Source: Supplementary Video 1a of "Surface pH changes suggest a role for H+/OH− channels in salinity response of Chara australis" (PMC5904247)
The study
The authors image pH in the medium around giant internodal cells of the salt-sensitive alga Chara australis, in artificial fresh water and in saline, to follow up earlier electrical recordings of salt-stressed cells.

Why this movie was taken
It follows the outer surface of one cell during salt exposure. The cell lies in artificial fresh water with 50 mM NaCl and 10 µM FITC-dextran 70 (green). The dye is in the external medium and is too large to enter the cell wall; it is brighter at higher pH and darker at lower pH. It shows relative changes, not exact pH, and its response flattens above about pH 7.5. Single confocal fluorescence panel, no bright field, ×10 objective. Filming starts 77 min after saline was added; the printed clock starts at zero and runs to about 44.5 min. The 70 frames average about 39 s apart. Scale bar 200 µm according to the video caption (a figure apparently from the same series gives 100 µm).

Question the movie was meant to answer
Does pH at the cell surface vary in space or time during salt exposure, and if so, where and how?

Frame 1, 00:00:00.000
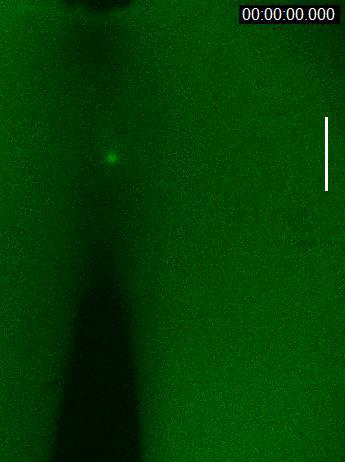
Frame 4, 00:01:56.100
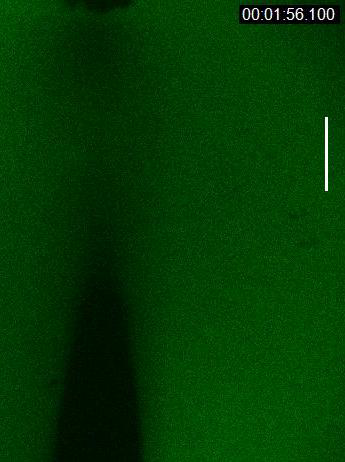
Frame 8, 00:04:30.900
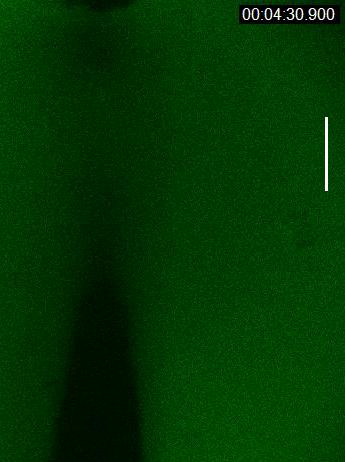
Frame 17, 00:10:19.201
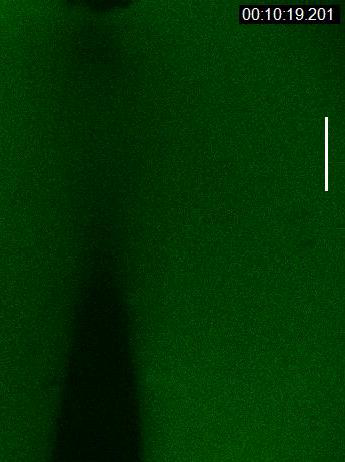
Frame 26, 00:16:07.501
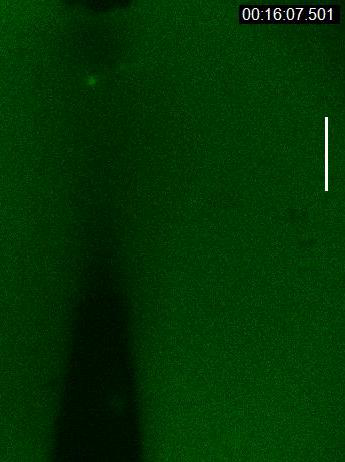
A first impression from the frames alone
The salt-exposed cell makes small, discrete, flickering alkaline patches instead of a band. Seen: compact FITC-dextran bright patches, tens of micrometres wide, appear over or against the cell, typically within one 39 s interval. They fade in place while the cell outline stays still. None has a clear core in the open medium, and none merge into a band. Established: the dye is brighter at higher pH, and H+ and small buffers diffuse across such a distance in about a second, so a patch lasting minutes needs continuous flux. Electrical work on salt-stressed Chara reports voltage noise attributed to transient H+/OH- channel opening. Inference: clusters of these channels open and close at separate points, which would be an optical, spatial counterpart of that noise. The signal is single-wavelength intensity, so local dye accumulation or a fluorescent attached organism remains possible for single spots.

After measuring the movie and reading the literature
Salt-stressed alga shows flickering alkaline spots, already published
In salty water, a giant Chara cell develops small bright spots on its surface that switch on, fade or persist; they are real and most likely alkaline, but they are the main published result of the paper this movie comes from.

What cannot be tested comes first: there is no pH-insensitive channel, no strong buffer, no voltage trace and no dead-cell control, so the movie alone cannot prove that brightness is pH, nor that channels cause it.

What is seen is secure. In this one salt-exposed Chara cell, discrete bright patches come and go on the cell surface. With a strict threshold there are 44 tracks, none in the open medium and no matching dark events; 32 last one or two frames and five last eight or more. Lower thresholds find more but also false events, so the faintest spots should not be counted. The cell edge is still, nothing is clipped, and background changes are smooth. A second cell, the only other movie, shows the same switching.

Three parts of the first reader's wording need narrowing. Onset within 39 s is a sampling limit, as the original series was about thirty times faster and the paper gives rises of 25-50 s. Six of 44 patches are still on at the end, and one brightens. Two neighbours overlap late, although no band forms.

Local alkalinisation is the best reading. Halos widen at fixed sites, and at site F the halo outlasts the core, though source growth or blur could add to this. The stronger support is the paper's: no spots before salt or in sorbitol, and loss with zinc or washout. The source being clustered H+/OH- channels is inference. Zinc is not specific, voltage noise precedes the spots by many minutes, no animal-type channel was found, and some cells without salt also show high-pH spots, with different dynamics. Wounds could explain a few persistent sites.

None of it is new. The source abstract states the patches, their transience and random distribution; Fig. 4 plots this very series as projection, lifetime map and kymograph; Fig. 6 draws the mechanism; and the Discussion links the spots to the voltage noise shown in Fig. 1. A later paper restates it. My only addition, onsets rising from 14 to 30 between halves without synchrony or clustering, comes from one cell and agrees with the authors' "random".

Verdict: real, very probably alkaline, channel origin plausible but unproven, and fully reported in the source.

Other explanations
1. Particles, epiphytes or dye aggregates on the wall: about 5%. For: some spots are compact and long-lived. Against: switching in place, broadening halos, reported loss with Zn and washout, absence in sorbitol.
2. Wound-wall or microwound alkaline spots: about 10%, for a few persistent sites. For: microperforation makes FITC-dextran spots (PMC5640205). Against: 32 of 44 tracks last only 1-2 frames, and the authors report different dynamics. No bright field here, so not excludable for the 5 long tracks.
3. Small charasome-free membrane areas, reported to cause alkaline spots (cited in PMC6820879): not a rival to alkalinity but another account of where spots arise. Untested; no organelle image here.
4. Focus or drift: about 3%. Edges are still, and spots switch independently.
5. Precursors of a normal band: about 5%. Spots coalesce into bands in AFW; here no band forms in 44 min and bands collapse in saline.
6. Noise or compression: excluded at 12 sd (0 in the medium, 0 negative), not for the faintest spots.

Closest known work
PMC5904247 (source, opened): same movie, observation and explanation. Nothing of the finding is left as new.
PMC8738779 (opened, passages): restates that in saline the banding pattern becomes transient alkaline spots with growing lifetime, and proposes CaSLOT as OH- transporter.
PMC4412000 (opened, passages): salinity-induced voltage noise and H+/OH- channels, electrical.
PMC5640205 (opened, passages): FITC-dextran alkaline spots in Chara, caused by microperforation instead of salt.
PMC6820879 (opened, passages): growth and decay of alkaline patches and bands with a membrane dye, light-driven; cites the source for spots coalescing into bands. No salt experiment in the passages read.

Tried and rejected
Burst synchrony: not different from a rising-rate Poisson (Fano 1.17, p=0.30). Ignition near active spots: no excess (median 80 px vs 64 px shuffled, p=0.89). Site re-use: my count is uninformative because shuffling nearly preserves it. General lifetime lengthening: all five long tracks start at frame 30 or later, but the median is 2 frames in both halves, limited by undersampling and by tracks cut off at the end. Negative excursions at 6-8 sd (56 and 10) count against the faintest spots; none at 12 sd. Bar size: the Fig. 4 100 um bar is shorter relative to the same spots than the movie bar, so the two are roughly compatible (my estimate).

